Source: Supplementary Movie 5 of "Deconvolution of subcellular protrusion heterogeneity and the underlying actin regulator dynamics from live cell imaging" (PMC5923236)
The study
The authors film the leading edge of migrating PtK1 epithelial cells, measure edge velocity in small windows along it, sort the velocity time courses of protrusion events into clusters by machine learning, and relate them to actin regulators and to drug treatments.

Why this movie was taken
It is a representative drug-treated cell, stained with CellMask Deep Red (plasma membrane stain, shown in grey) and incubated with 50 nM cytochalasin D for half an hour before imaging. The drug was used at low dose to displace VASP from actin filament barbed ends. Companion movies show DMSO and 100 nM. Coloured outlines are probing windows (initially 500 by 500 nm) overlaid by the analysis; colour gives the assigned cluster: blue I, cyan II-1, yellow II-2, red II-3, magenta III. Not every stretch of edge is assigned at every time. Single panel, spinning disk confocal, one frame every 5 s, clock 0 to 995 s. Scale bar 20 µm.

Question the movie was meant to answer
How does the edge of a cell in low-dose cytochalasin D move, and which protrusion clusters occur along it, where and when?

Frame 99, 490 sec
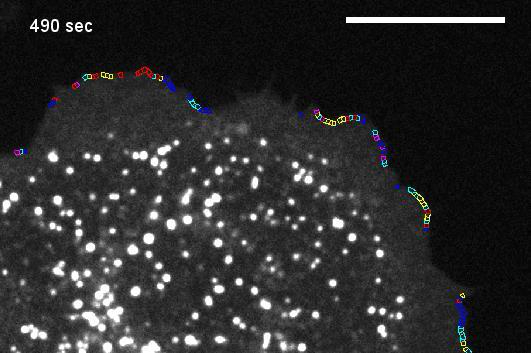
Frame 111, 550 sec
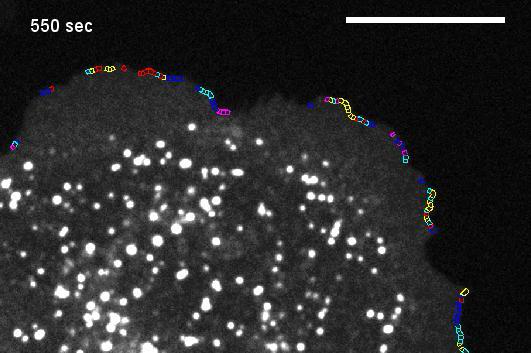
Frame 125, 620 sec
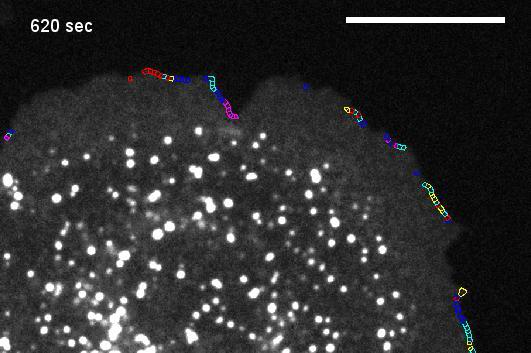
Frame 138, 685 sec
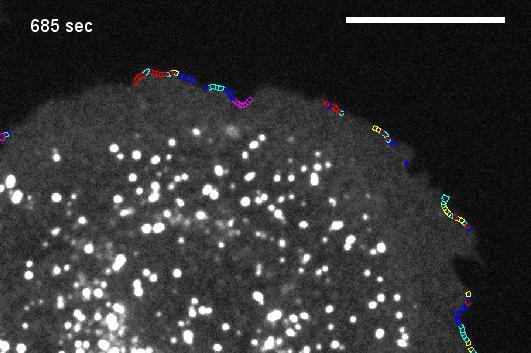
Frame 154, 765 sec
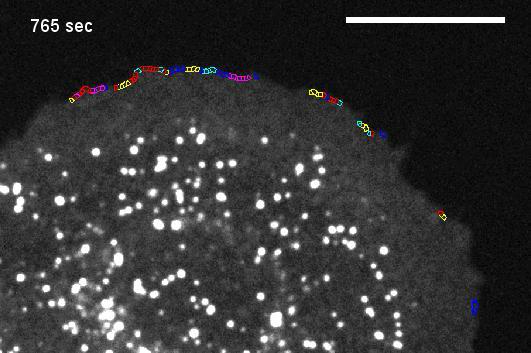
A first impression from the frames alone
Two lateral protrusion fronts converge on a cleft, and the meeting point then makes the largest advance of the movie. Seen: the left lobe's flank and the regrowing plateau close in on the cleft from opposite sides (about 480-640 s). The cleft floor, labelled cluster III, then fills and carries the merged front outward until about 880 s. Established: in simple excitable media, colliding waves annihilate and leave a refractory zone. Inference: here the meeting site protrudes longest, so the fronts may add (shared activator, branched network entering from both sides) or the withdrawn cleft may simply be the most recovered edge. An accelerating event would then be a product of fronts meeting and not only of local VASP activity. There is one clear example.

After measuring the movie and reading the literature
Two edge waves meet; the notch advances furthest
In one cell, two stretches of outward motion ran towards each other along the edge and stopped at a notch, which filled and then made the longest advance measured on that margin, mostly because it started lowest and was carried out in a broad burst shared with its neighbours.

In this cell in 50 nM cytochalasin D, two advancing stretches of edge closed on a notch, and the notch then travelled furthest. This is one event in one cell, but it is real. Outward motion moved rightward along the left lobe from about 485 to 585 s and leftward along the plateau from about 440 to 615 s. The floor began to move in sequence from both sides inward, so it did not start before the fronts. It made the longest advance measured, 10.2-10.5 um, in vertical and polar measurements alike.

Whether the fronts add is another matter, and the tests run do not establish it. No activity probe exists here, collisions were not scored in other cells, and recovery time was not matched. Against edge of equal velocity and curvature, 10 of 17 filled clefts in the paper's six movies advanced more than the median and 7 did not (p=0.17). Leaving out Movie 1 gives p=0.048. The three clefts in this movie fall at the 99th, 55th and 2nd percentile; ours is the first.

What is seen is this. After the meeting both flanks retracted at about 660-700 s while the notch filled. From about 715 to 750 s a broad burst then moved the whole stretch. I first took it for another wave from the left. A further test went against that: the burst was nearly synchronous and earliest beside the notch, whose centre never stopped. That leaves room for the notch to have seeded it, although an edge stretch at x=300-315 began almost as early.

The notch went furthest chiefly because it began lowest: advance tracks starting depth at r=0.95. From the line joining the crests it gained 4.7 um against 3.7 and 3.4 um beside it, and it was no faster than the plateau. About 1 um remains unexplained. Annihilation, levelling and priming are all inference. So is the idea that the 250 s clustering window turns fill plus burst into an accelerating label; magenta labels appear both before and after the meeting.

The source text and figures examined, including the supplementary cytochalasin figure, show no collision analysis. The nearest paper opened describes colliding dorsal ruffle waves, which usually annihilate and recur; lateral edge waves and excitable lamellipodia are known. What is left is a single free-edge meeting whose notch skipped the flanks' retraction. I call it a new case of a known kind.

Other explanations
1. The meeting adds activity or seeds the next burst, about 20%. For: 99th percentile at this site; burst earliest beside the notch, within 5-35 s of the rest; without Movie 1, filled clefts exceed matched edge (medians 1.56 and 1.13 um, n=15, p=0.048). Against: all 17 sites p=0.17, median percentile 62; in this same movie the other two filled clefts are at the 55th and 2nd percentile; x=300-315 starts almost as early without adjoining the notch; plateau speed is as high; flanks retract between meeting and burst.
2. Concave edge itself protrudes or straightens, about 15% as sole cause and likely part of the fill. For: 20 filled clefts out-advance unmatched edge (3.9 vs 0.1 um); the plateau shoulder at x=250-262 retracts at 2-2.7 um/min while the floor rises, which levels the notch. Against: levelling alone should not leave a summit at x about 233.
3. Most recovered edge: included in the best explanation; depth and recovery time were not separated.
4. Segmentation, drift or projection artefact, under 3%: polar and vertical agree.
5. Drug effect: untested; one movie per condition, and cleft filling also occurs in DMSO, CK689 and untreated cells.

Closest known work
Nearest opened: PMC4289068 (passages). Circular dorsal ruffle waves in fibroblasts annihilate in 79% of collisions, one survives in 21%, and waves recur every 5-6 min. Same: fronts meet and stop, motion returns later. Different: dorsal ruffles, not the free edge, and no advance after collision. What is left as new: one free-edge meeting where the notch skips the flanks' retraction and goes furthest.
PMC10332813 (passages): review; actin waves may annihilate on collision, and waves reaching the border can deform the contour.
PMC3914813 (passages): reviews lateral edge waves, including bulges that split and travel in different directions, and models excitable lamellipodia with a refractory period.
PMC8185649 (abstract only): WAVE complex at saddle curvature, offered for self-straightening lamellipodia; candidate for the fill.
PMC12527913 (abstract only): curvature-dependent closure of epithelial gaps; multicellular.
PMC3305346, PMC7380942 (searched inside for collision terms): no relevant passage.
No measurement of advance after lateral edge fronts meet was found, in open titles and abstracts only.

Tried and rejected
A third rightward wave as the carrier of the advance: withdrawn. Burst onsets are within about 35 s over x=180-315, earliest beside the notch, and lag correlations with the notch are mostly weak (0.27-0.50, except 0.73 and 0.70 at the two ends) with mixed signs.
Unmatched cleft comparison (20 sites, 3.9 vs 0.1 um): not evidence for addition; with matching p=0.17, 10 of 17. Sites within a movie are not independent; the p=0.048 came from dropping Movie 1 afterwards.
Two-sided (n=9) versus one-sided (n=8) fills: medians 3.55 and 0.99 um, but matched percentiles 62 and 54. This score called the present cleft one-sided (0.2 and 1.2 um) because its mask peaked at 665 s, after the right front stalled.
Cluster III labels arise at concave edge: rejected (24% concave against 21-34% for others, p=0.06 in the opposite direction; labels may reappear).
Cleft starts before the fronts: rejected.

